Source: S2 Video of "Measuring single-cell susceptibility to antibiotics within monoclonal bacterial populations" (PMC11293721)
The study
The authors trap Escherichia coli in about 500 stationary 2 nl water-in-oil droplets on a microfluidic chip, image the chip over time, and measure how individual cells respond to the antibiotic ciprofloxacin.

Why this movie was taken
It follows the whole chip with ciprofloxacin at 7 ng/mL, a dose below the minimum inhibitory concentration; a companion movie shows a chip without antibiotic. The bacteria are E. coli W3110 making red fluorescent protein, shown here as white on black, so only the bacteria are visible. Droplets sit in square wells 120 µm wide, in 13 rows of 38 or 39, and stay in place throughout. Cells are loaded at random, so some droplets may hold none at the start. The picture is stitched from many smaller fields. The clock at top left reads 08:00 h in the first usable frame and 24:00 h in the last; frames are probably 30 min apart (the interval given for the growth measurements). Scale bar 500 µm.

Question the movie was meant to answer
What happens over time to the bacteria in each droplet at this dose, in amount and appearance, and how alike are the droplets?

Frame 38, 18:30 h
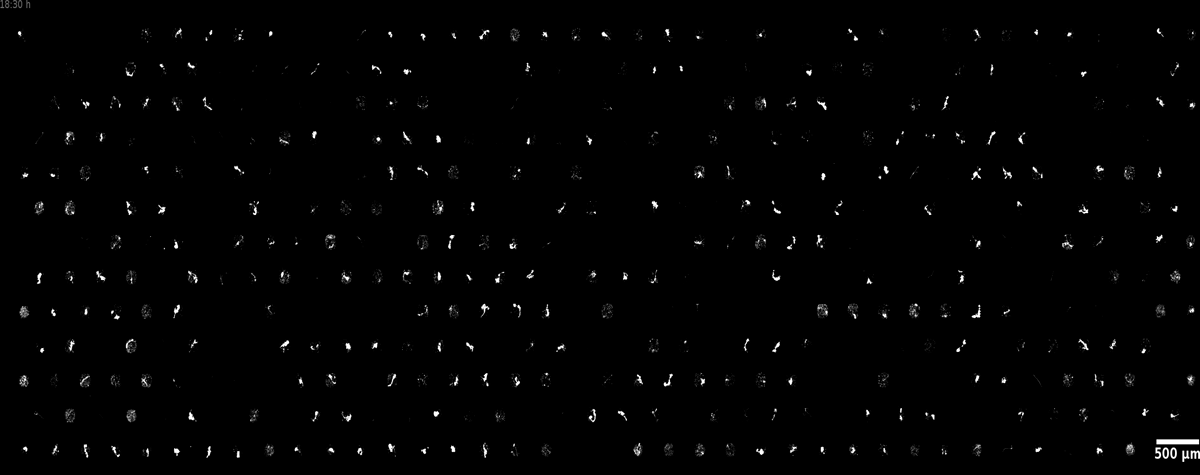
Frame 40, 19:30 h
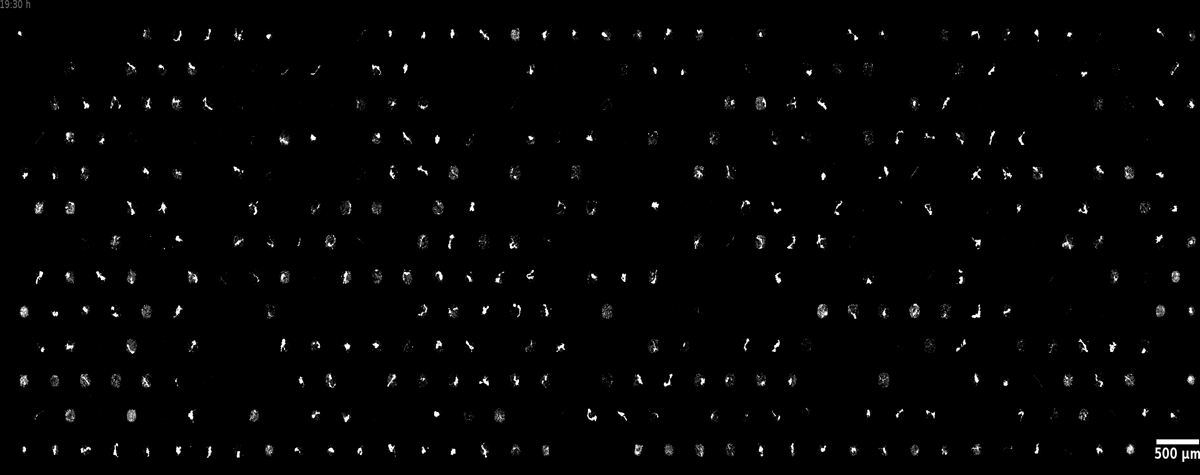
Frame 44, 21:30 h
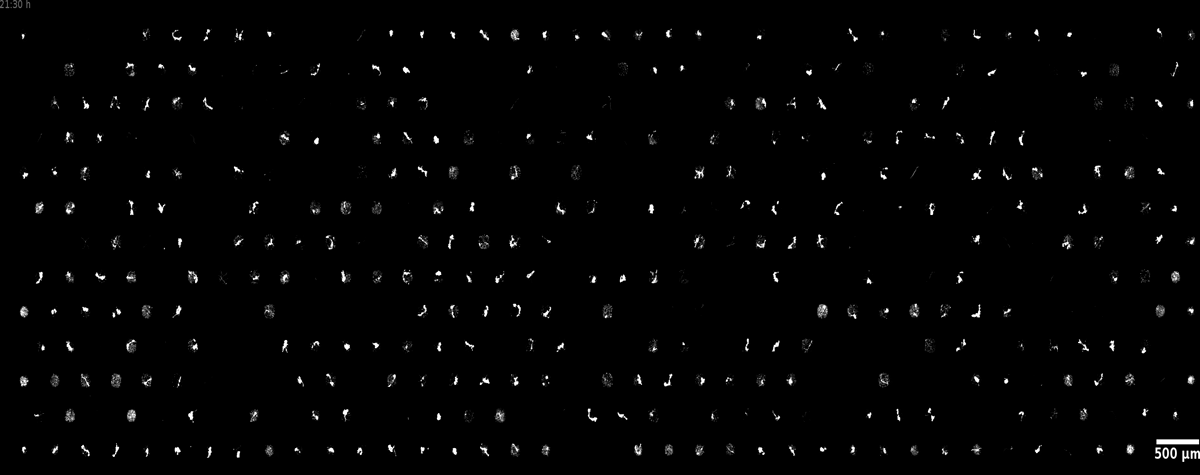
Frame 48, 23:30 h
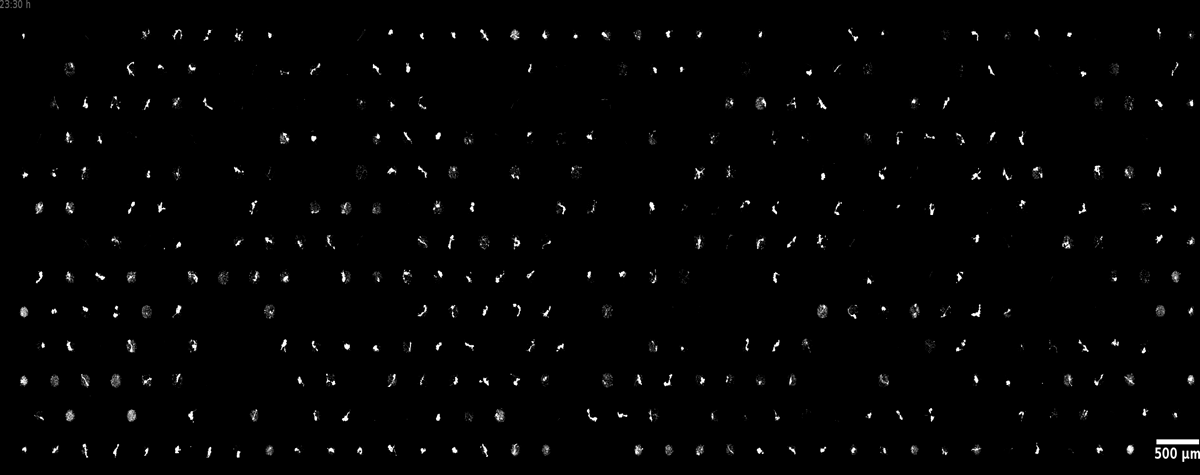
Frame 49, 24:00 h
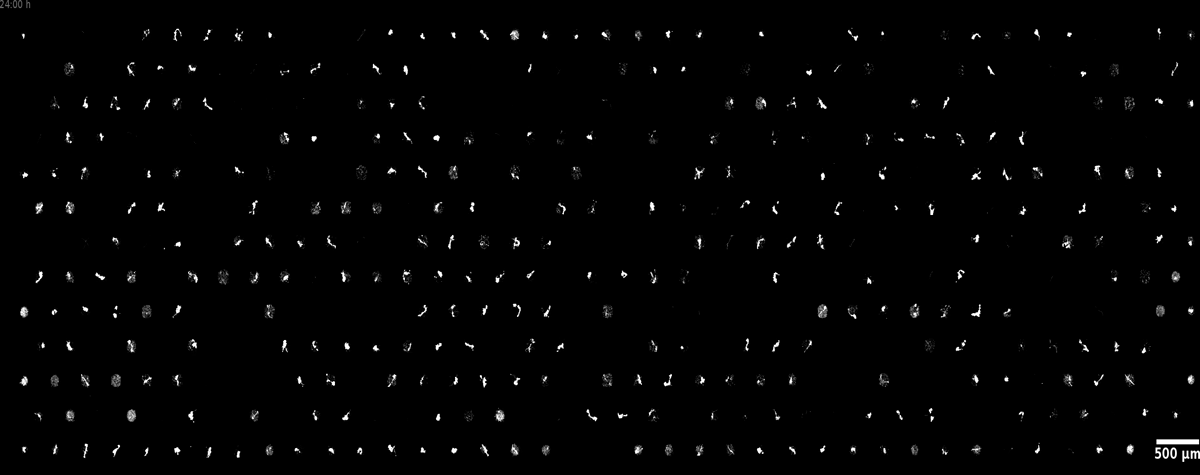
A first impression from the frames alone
Late movement seems to survive mainly in the droplets with least bacterial mass. Frames: after 19:30 h most dense bodies keep their pose, while several faint, low-mass droplets a few wells away still show filaments changing orientation from one time point to the next. Established: E. coli motility depends on energy supply, and oxygen runs out faster in crowded volumes. Inference: motion may stop according to each droplet's own biomass rather than at one time across the chip, which would make the movie an internal test of oxygen or nutrient exhaustion against general ageing or sticking. It is not clean: a dense dumbbell-shaped body still turns around frames 45-47, and one faint streak stays fixed.

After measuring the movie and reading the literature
Bacterial motion fades chip-wide; still-growing droplets move longer
In droplets of bacteria under a weak antibiotic dose, pose changes between half-hourly pictures fade across the whole chip; 17 of 34 droplets still gaining signal late on kept moving, against 26 of 277 of the others, so the amount of bacteria alone does not decide which ones still move.

First, what fails. The proposal that each droplet's biomass stops its motion needs arrest to follow mass; in this movie it does not once time, growth and shape are allowed for (partial 0.03). My own alternative, growth state, also has a test against it: 21 droplets that stopped growing mid-window became only slightly stiller (0.80 to 0.85). The oxygen and non-flagellated tests cannot be run here.

The sight itself is partly right. Of 311 occupied droplets, 43 still change pose in frames 40-49: 13 of 38 sparse ones against 30 of 273 others. The named streaks do turn, and fixed faint filaments (0.95-0.98) show that dimness does not fake motion. But 30 of the 43 movers are not sparse, so movement does not survive mainly there.

The largest effect is time. At constant mass, corrected similarity rises from 0.37 at frame 27 to 0.95 at frame 46. Compact clumps shift about eight times less by the end, with no steady dependence on mass. The untreated chip has a strong raw mass correlation (0.79). Full, saturated droplets supply part of it, and clumps that do not fill the well show little, yet 0.36 survives controls; a mass effect in that chip is not excluded.

A better marker of late motion is late signal gain: 17 of 34 growers move, against 26 of 277 others. The contrast holds in sparse and denser droplets, in bright-body displacement, and after one-to-one matching for mass and compactness (17/34 against 2/34). Still, 26 of the 43 movers are not growing, 15 of them compact tangles, a class without growers. Growth also adds new cells to the picture, frame-by-frame growth adds little, and a second timing index is weak. Growth state is therefore at best a contributor; jamming or sticking of tangles remains a serious rival. The cause is untested, and half-hour steps cannot measure swimming.

The nine-droplet movie appears to show the same wells, so nothing here is an independent replicate.

The paper describes swimming, clumps and filaments; its text passages, review file, Figs 1-5 and S1 Fig contain nothing on motion stopping that I found. Oxygen-driven immotility in E. coli droplets (PMC12541401) and slowing near carrying capacity (PMC5072838) are in print. What is left is modest: on one chip, late-growing droplets outlast matched neighbours in movement.

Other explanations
1. Droplet biomass sets arrest through oxygen or nutrients (first reader). Needed tests: arrest time against mass (run), oxygen dye and non-flagellated strain (cannot be run). For: raw rho 0.26; mass at frame 34 vs arrest frame rho -0.41; S1 (0.36 after controls). Against: 0.03 after time, growth and compactness; mass at arrest CV 0.42; compact clumps in S2 show no steady mass dependence (-0.18 to 0.22) while displacement falls 1.96 to 0.24 px. Likelihood about 0.15 as main cause in S2; a part is not excluded.
2. Jamming, settling or sticking of tangles. For: compactness rho 0.37 with stillness; none of 109 compact clumps is a grower, and their median shift is 0.30 px; some faint filaments fixed throughout. Against: diffuse non-growing droplets are as still (7/80 and 4/53 moving) as compact ones (12/123 and 3/21). Likelihood about 0.25; may act together with growth state.
3. Measurement: saturation and outline raise NCC in full droplets. For: between-droplet baseline rises with mass, 0.51 to 0.65 in S2 and 0.53 to 0.87 in S1; correction shrinks S2's late correlation to about 0.1. Against: visible rotation, static faint controls. Probably supplies much of the mass correlation, not the motion.
4. Focus or illumination dip at frames 35-36 (3.16 to 1.89): not within frames 40-49.
5. Spatial gradient: neighbour rho 0.13, edge at most 0.11; weak.

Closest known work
PMC12541401 (passages opened), nearest: oxygen uptake makes concentrated regions of motile E. coli in quasi-2D droplets immotile while dilute ones stay motile. Same: confinement and density-linked loss of motility. Differs: dense prepared suspensions, 0.3-3.5 mm droplets between oxygen-impermeable plates, oxygen measured, no antibiotic.
PMC5072838 (passages opened): ancestral E. coli swimming speed rises in rapid growth and declines near carrying capacity. Same: motion fading as growth ends. Differs: batch culture, cell tracking.
PMC6877613 (passages opened): dense E. coli in PDMS channels stay motile for hours given oxygen and energy.
Openings only: PMC5259725 (faster growth, more flagella), PMC5435708 (motile antibiotic-elongated cells), PMC8536744 (migration under ciprofloxacin).
Left as new: only the droplet-by-droplet link, on one antibiotic chip, between late signal gain and late motion.

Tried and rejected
Mass threshold for arrest: CV 0.42. Raw S1 correlation as replication: inflated by full droplets, though not wholly removed by controls. S3 as replicate: apparently same wells. Spatial gradient: weak. Half-rise timing: weak. Faintness noise: static faint filaments score 0.95-0.98. Within-droplet stop at growth plateau: weak, against my reading. Growth test inside compact clumps: impossible, no growers. Searches for droplet-by-droplet arrest found no direct precedent.

